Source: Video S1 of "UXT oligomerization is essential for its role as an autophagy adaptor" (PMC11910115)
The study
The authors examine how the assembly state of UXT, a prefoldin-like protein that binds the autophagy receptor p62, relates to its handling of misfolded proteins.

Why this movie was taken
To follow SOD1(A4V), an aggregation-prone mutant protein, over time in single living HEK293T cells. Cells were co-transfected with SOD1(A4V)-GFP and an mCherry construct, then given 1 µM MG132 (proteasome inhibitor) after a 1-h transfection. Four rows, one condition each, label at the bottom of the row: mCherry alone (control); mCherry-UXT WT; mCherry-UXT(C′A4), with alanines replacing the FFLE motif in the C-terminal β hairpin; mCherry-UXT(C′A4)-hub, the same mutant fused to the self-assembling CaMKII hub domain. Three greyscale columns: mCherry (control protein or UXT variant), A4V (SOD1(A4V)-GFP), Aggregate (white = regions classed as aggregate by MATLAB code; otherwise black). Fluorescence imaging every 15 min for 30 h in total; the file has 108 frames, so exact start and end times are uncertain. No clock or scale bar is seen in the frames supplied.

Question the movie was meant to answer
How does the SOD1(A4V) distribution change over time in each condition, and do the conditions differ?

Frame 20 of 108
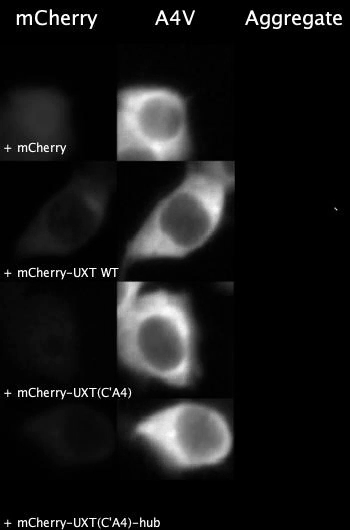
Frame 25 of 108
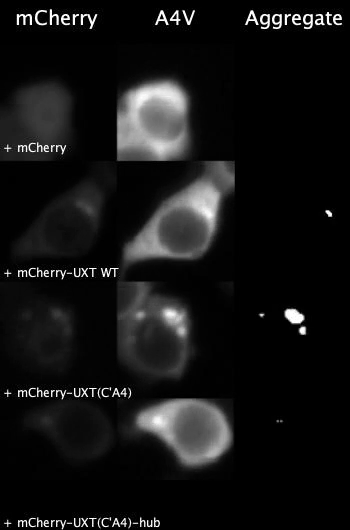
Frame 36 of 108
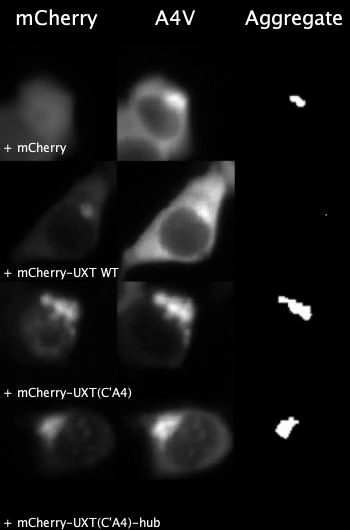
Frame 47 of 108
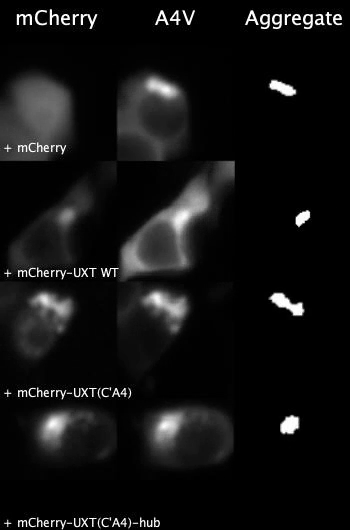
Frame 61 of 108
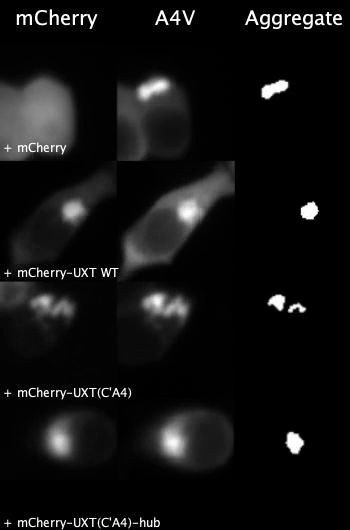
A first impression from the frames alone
UXT and SOD1(A4V) condense in opposite order: UXT first with WT, SOD1(A4V) first with the FFLE mutant. In the WT cell, a UXT streak (19-25) tightens into a compact body (28-43) while SOD1(A4V) there is only weakly enriched, and a clear SOD1(A4V) inclusion follows at 47-61. In the UXT(C'A4) cell, SOD1(A4V) foci are plain at frame 22 with UXT(C'A4) barely detectable, and the mutant then brightens in existing foci (25-40). Inference: assembled UXT may make a scaffold, perhaps with p62, that later takes in cargo, whereas the unassembled mutant may only join aggregates made without it. The low UXT(C'A4) signal at onset is a serious confound.

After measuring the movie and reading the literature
UXT body forms before clear SOD1 inclusion
In the single cell shown with normal UXT, UXT packs into a compact body about five hours before the disease protein is clearly concentrated there, but the claimed reverse order in the single mutant-UXT cell amounts to at most about one 15-minute frame and does not survive all analysis settings.

What the claim needs and lacks comes first. Opposite order requires onset lags in several dose-matched cells per condition, p62 labelled, and p62-null cells. None can be run here: the movie has one cell per condition, and Video S2 is brightfield. The test that could be run, onset lag under 54 settings, does not support opposite onset. Lag was zero in 46/54 for wild type; in the mutant SOD1(A4V) led in 33/54, usually by one frame, and 21/54 gave zero.

UXT is thought to help p62 gather misfolded protein. If it builds a scaffold, it should concentrate before its cargo. In the one wild-type cell this is partly seen. UXT tightens beside the nucleus from about frame 26, reaching twice its surroundings by frames 29-31, while SOD1(A4V) there stays at 1.2-1.3 until frame 46 and reaches about 1.5 at 47-50. The cargo share falls from 0.58 to 0.28 and returns to 0.57, the late rise holding in 54/54 settings, and a measure that needs no channel alignment agrees. The enrichment gap is about five hours. But cargo is not absent: SOD1(A4V) specks and mask pixels appear there at frames 17-18, and a large soluble pool could hide small aggregates. So the body is UXT-rich first and cargo-rich later; whether UXT arrives first is unresolved.

In the one mutant cell, SOD1(A4V) foci and co-localisation both appear at frames 21-22. The mutant's later brightening follows a rise in the whole cell, with focus contrast little changed. A dimming test argues that low signal alone need not delay detection, so a one-frame lag may be real; it is still small. Per-row display scaling prevents dose comparison.

The one hub cell, whose assembly is restored, should show a UXT lead if assembly sets the order. It shows none in 30/54 settings and one or two frames in 24/54.

The paper plots only SOD1(A4V) (Figure 5E), with late aggregation in wild-type cells (n=23). Its Discussion proposes that UXT hexamers loaded with misfolded protein assemble and then attract p62 (Figure 6E), which predicts joint loading rather than a cargo-poor stage. Nearest known is the group's 2021 paper, where UXT forms puncta without SOD1(A4V) aggregates. What is left as new is one cell's two-channel time course.

Seen: staged enrichment in one wild-type cell. Untested: its cause, its link to assembly or p62, and its generality. The deciding measurement is onset lag across the authors' existing 23, 12 and 20 cells using raw, dose-matched intensities.

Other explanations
1. Truly opposite order set by high-order assembly (about 12%). For: WT enrichment lead; A4V ahead in 33/54 settings in C'A4; UXT ahead by 1-2 frames in 24/54 in hub. Against: WT onset lag 0 in 46/54; hub 0 in 30/54; C'A4 0 in 21/54; 1 cell each.
2. Diffuse A4V masks aggregated A4V (about 28% as the whole WT explanation). For: widefield image, mask pixels from fr 17, A4V local excess 1.2-1.3. Against: A4V excess rises at fr 43-50 while UXT contrast stays flat. Cannot be excluded without a soluble/insoluble separation.
3. Expression dose and timing: can explain the condition difference. UXT rows each reach about 250 at their own time (WT fr 81, C'A4 and hub fr 45), suggesting per-row scaling, so dose cannot be compared. The authors say expression was comparable 'at the time of analysis', not at onset.
4. Aggregation speed of the chosen cell: C'A4 A4V collapses in about 4 frames, which alone shortens any lag. Untestable here.
5. Bleed-through: unlikely; the control cell's A4V inclusion is not seen in mCherry (correlation 0.02-0.09, fr 37-45).
6. Dim, compressed mCherry: WT mCherry dimmed to 0.3-0.5 with block averaging and coarse levels still rises at the same frames, against this rival. It does not copy the true codec, and WT started brighter.
7. Channel misalignment of a few pixels: UXT and A4V peaks sit about 5 px apart in C'A4 even late, not corrected; the alignment-free measure gives the same WT result.

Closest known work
Nearest: PMC8007730 (opened, excerpts), same group. Same: UXT puncta without A4V aggregates, UXT dense beside A4V aggregates, A4V clusters coalescing live. Left as new: the time course of both channels in 1 WT cell, with a UXT-rich, A4V-poor stage of about 5 h.
PMC11910115 (source, opened): assembly-dependent clustering and clearance and a model of loaded hexamers assembling; no onset order.
PMC11163288 (opened, excerpts): induced p62 condensates collect polyQ aggregates that already exist. Same: adaptor body gathers cargo. Differs: p62, light-induced, polyQ.
PMC11611905 (opened, excerpts): TAX1BP1 is not a constitutive part of p62 condensates. Same: staged composition. Differs: adaptor, not cargo, is staged.
PMC10730909 and PMC6249355 (abstracts only): NEMO with p62 at alpha-synuclein aggregates; USP10 with p62 driving aggresomes that contain alpha-synuclein.

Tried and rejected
Single brightest-spot tracking: the peak jumped between sites before fr 20, so a joint locator and a 54-setting sweep were used. Onset thresholds for WT depended on the metric (A4V 18 or 25, UXT 20 or 25), so no WT onset order is claimed. Compression and dimness as the cause of the C'A4 lag: not supported by the dimming test. No frame repeated its predecessor; no bleed-through seen. Six searches found no report of UXT-versus-SOD1 onset order.

